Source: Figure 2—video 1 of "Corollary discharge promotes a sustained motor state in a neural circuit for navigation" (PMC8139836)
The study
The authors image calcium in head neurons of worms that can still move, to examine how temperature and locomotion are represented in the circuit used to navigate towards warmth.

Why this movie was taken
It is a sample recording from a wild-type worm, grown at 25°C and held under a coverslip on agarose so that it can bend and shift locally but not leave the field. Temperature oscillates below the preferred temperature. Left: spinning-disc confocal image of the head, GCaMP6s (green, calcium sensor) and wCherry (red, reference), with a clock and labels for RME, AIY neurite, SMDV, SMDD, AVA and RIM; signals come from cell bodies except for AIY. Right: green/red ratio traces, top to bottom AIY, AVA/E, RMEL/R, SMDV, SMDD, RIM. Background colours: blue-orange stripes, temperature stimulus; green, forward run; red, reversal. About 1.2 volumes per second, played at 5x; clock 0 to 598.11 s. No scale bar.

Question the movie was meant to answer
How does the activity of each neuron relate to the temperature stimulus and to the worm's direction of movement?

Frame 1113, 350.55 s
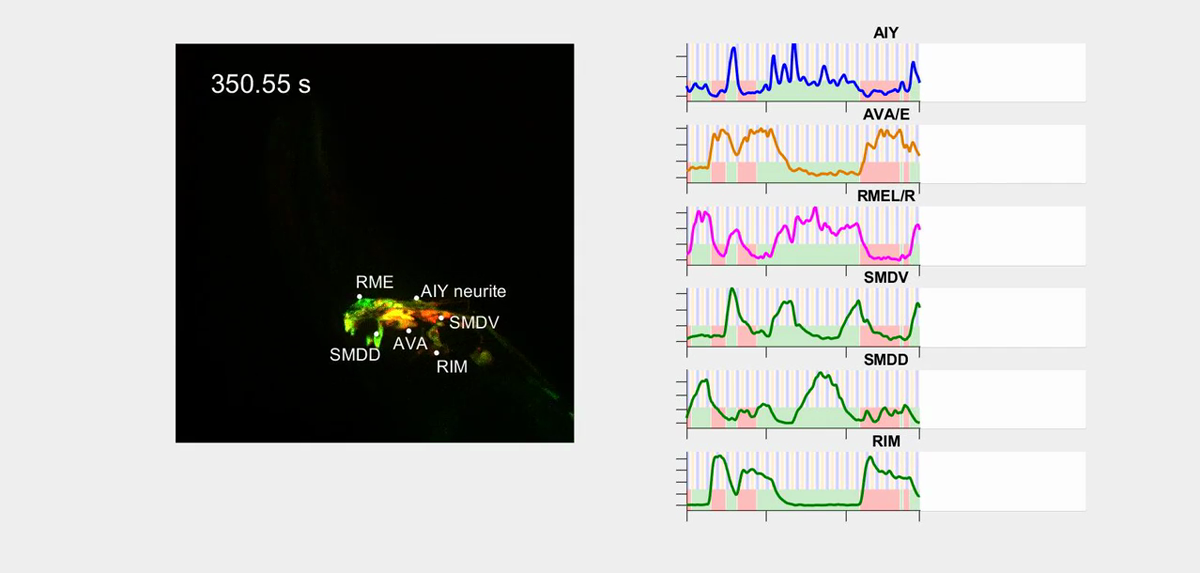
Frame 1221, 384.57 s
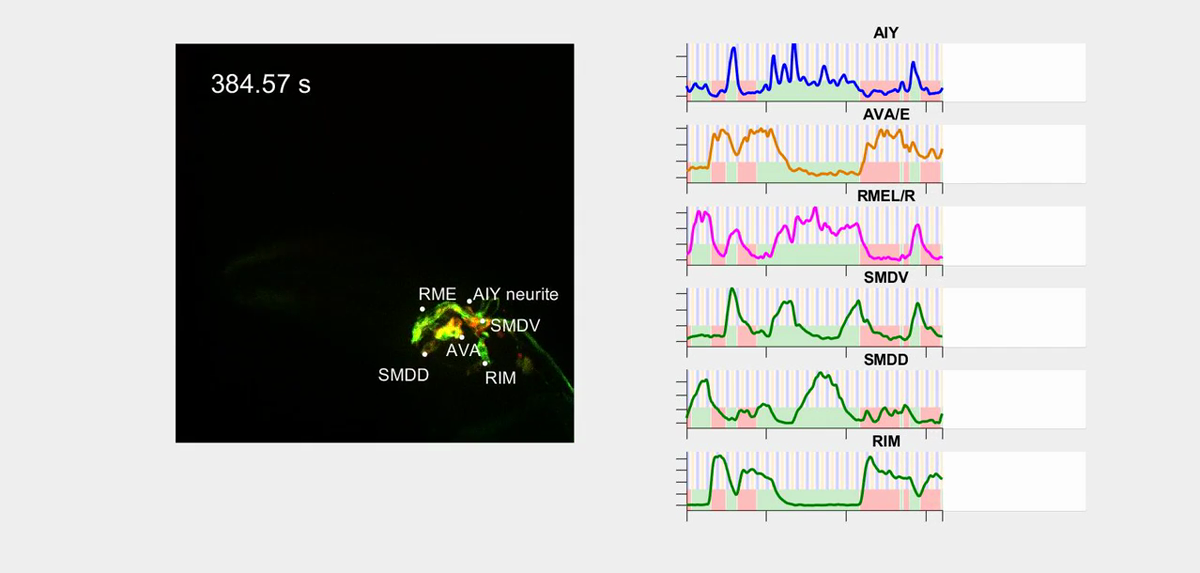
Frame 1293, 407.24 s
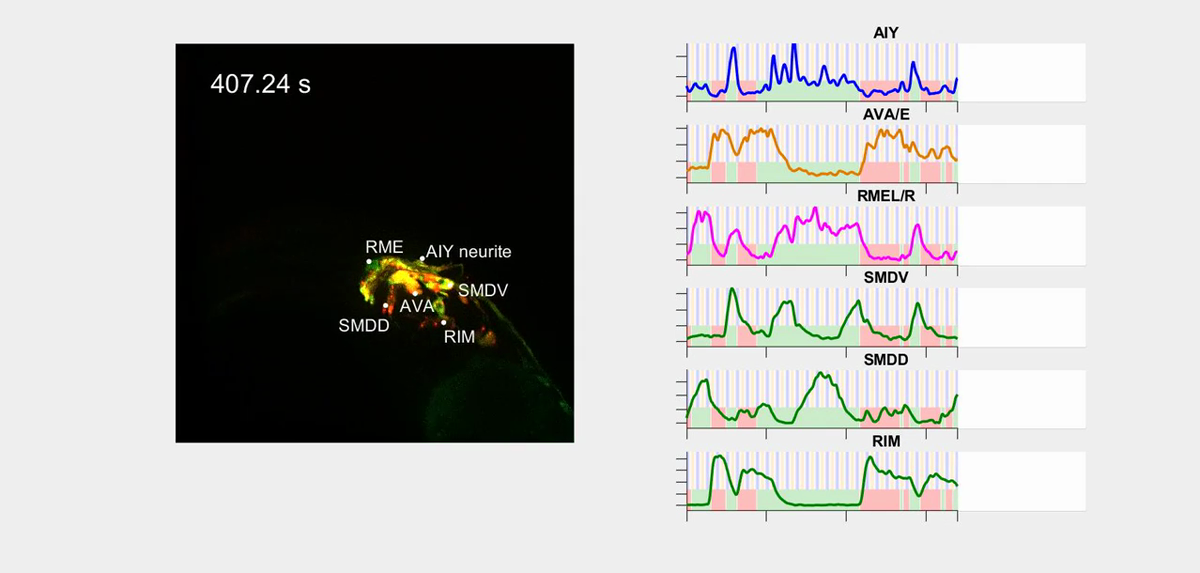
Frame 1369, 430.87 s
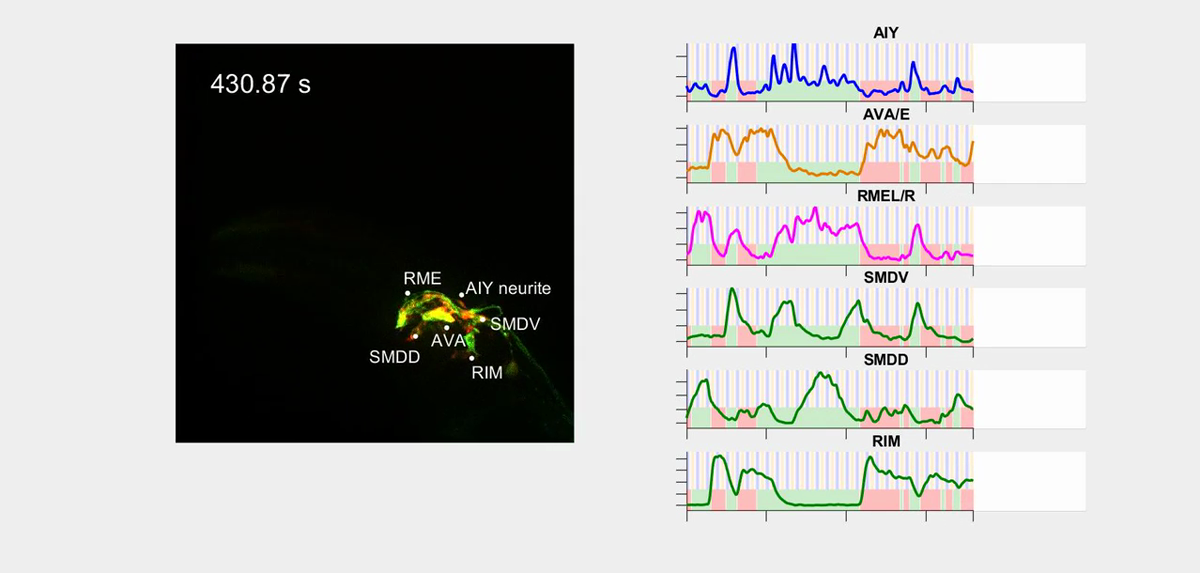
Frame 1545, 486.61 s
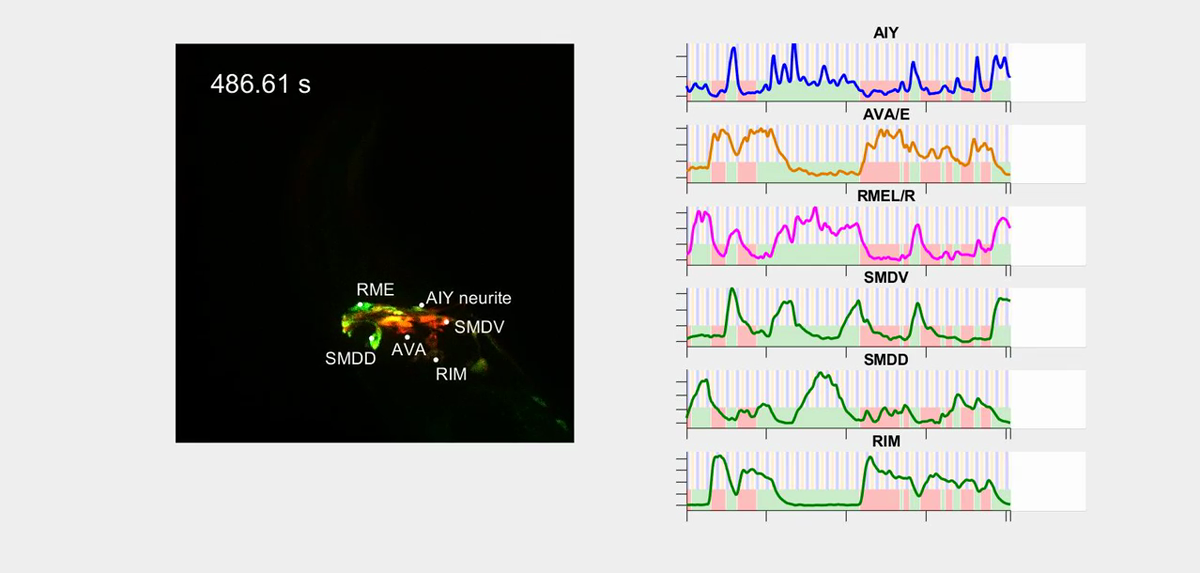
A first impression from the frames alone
RIM turns upward nearly 10 s before AVA/E in two reversals that start from a half-active state. Seen: RIM turns up near 349 s while AVA/E sinks until about 358 s, and RIM turns up near 410-412 s while AVA/E falls until about 419 s and climbs steeply only after 425 s. The reversals were scored from about 351 and 412 s. From near baseline (about 32 and 260 s) both rise together. Established: AVA, AVE and RIM are electrically coupled and RIM also releases tyramine. Inference: coupling or drive order may depend on the state from which reversal begins, with RIM reactivated by inputs that AVA/E does not share when the circuit has not fully shut down.

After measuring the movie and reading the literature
RIM led AVA/E twice, without a rule
In two of four reversals that one worm began with its backward circuit still partly active, the calcium trace of RIM turned up about nine seconds before that of the backward-command neurons AVA/AVE, but none of three such reversals in a second worm began this way, so two worms do not show that the starting state sets the order.

AVA and AVE command backward movement in the worm; RIM, joined to them by electrical and chemical synapses, is active in the same reversals. The first reader saw RIM turn up nearly 10 s before AVA/E in two reversals that began while the circuit was half active, and suggested that starting state sets the order.

The tests that would settle the cause, separate fast imaging of AVA and AVE, silencing RIM and removing the gap junctions, cannot be run on these movies. The one test that can, comparing starts in a second worm, came out against the rule.

The observation holds. RIM minima at 348 and 408 s precede AVA/E minima at 357 and 417-419 s; at 10% of the rise the leads are 8.3 and 11.9 s. RIM's own cell body dims and recovers at the first time. AVA is clipped in the display, so its half rests on the authors' trace. From baseline in this movie the two rise within 1 s.

The rule does not hold as stated. Under one measuring rule, RIM leads by 5 s or more in 2 of 7 starts from partial activity, both in this worm (2 of 4) and none in the second (0 of 3), and in 1 of 7 other starts. At 161 and 441 s AVA/E comes first by over 2 s; near 388 s AVA/E rises and RIM does not. Evidence the other way: at half rise the counts are 3 of 7 against 1 of 7, and the long lead from quiet at 564 s shrinks to 1.6 s. With two worms, a weak dependence on state is not excluded.

What is seen is variable timing between two slow signals; the cause is inferred. Slow AVA decay, described elsewhere, may explain part of the first lag: an 8 s leaky filter improves the fit but moves the minima by only about 3 of 9 s. It does not explain the second, where AVA/E rises steeply at 425 s. Mixed cells are possible because signals come from the brightest 30 pixels of connected regions, but this is untested. AIY bleed-through is weakly supported at best.

The paper plots the recording in Figure 2E and an average AVA-RIM correlation near zero lag in Figure 2I, and says nothing of onset order in the passages I read. The nearest paper opened, PMC8439659, already reports slow AVA decay and neurons active in only some instances of a behaviour. What is left as new is two single events in one worm. Low interest.

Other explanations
Shares of a single main cause, adding to 100% with the 60% above. 1. State-dependent drive order, as the first reader proposed: 12%. For: both events, none of the two baseline starts in the same movie, and half-rise counts of 3 of 7 against 1 of 7. Against: 5 of 7 partial starts lack it at 10% rise, two of them with AVA/E first by over 2 s (161, 441 s); 564 s leads from a quiet circuit. 2. Occasional real dissociation, RIM driven by an input AVA/E does not share, independent of state: 15%. For: event 2, where RIM rises 12 s before AVA/E at half rise. Against: one to two events, RIM rise there only 0.14 of range, AVA soma clipped. 3. Signal mixing or bleed-through in the AVA/E region as sole cause: 10%. For: crowded, clipped patch; AVA/E bump at 340 s near an AIY peak. Against: AVA/E-AIY correlation weak in the windows (0.31 and -0.11); cell mixing untested. 4. Tracking or plotting error: 3%. Against: RIM soma follows its trace, frames change normally.

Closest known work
Nearest: PMC8439659 (opened, passages). Same: AVA calcium decays slowly after reversal, and some neurons are active in only some instances of a behaviour. Differs: no RIM against AVA/E onset by starting state. PMC10482346 (opened, passages): RIM triggers reversals through gap junctions with AVA/AVE. Same cells; differs: no simultaneous onset order in the passages read. PMC8570696 (opened, passages): RIM stabilises both motor states, cites RIM-dependent variability; differs: mostly behaviour. Gordus 2015 and Kato 2015 were not retrieved. Left as new: only two individual 8-12 s RIM leads in one worm, with no rule attached.

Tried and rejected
Corrected from my first version: I had used the 536/546 s pair in video 2 as a long lead (10.5 s), but it lies in a flat baseline and I had discarded such pairs in the main movie, so it is dropped; the 564 s start is kept by its 10% rise (8.7 s), although its half rise differs by only 1.6 s. I had also counted 447 s as partial activity although AVA/E is at 0.02 there; it is now with the low starts. Percentages no longer overlap. First automatic detector jumped between events; replaced by one rule per scored start. Minimum times from flat baselines (leads of 7.5 to 12 s at 260, 77, 263 s; -9 s at 344 s) are noise and not used. AVA soma ratio: clipped. Leaky filter as full cause: too small. AIY bleed-through: weak correlation. Whole-trace correlation: best shift 3 s (0.893 against 0.878 at zero) and 1.5 s in video 2 (0.898 against 0.890); peaks too broad to decide.

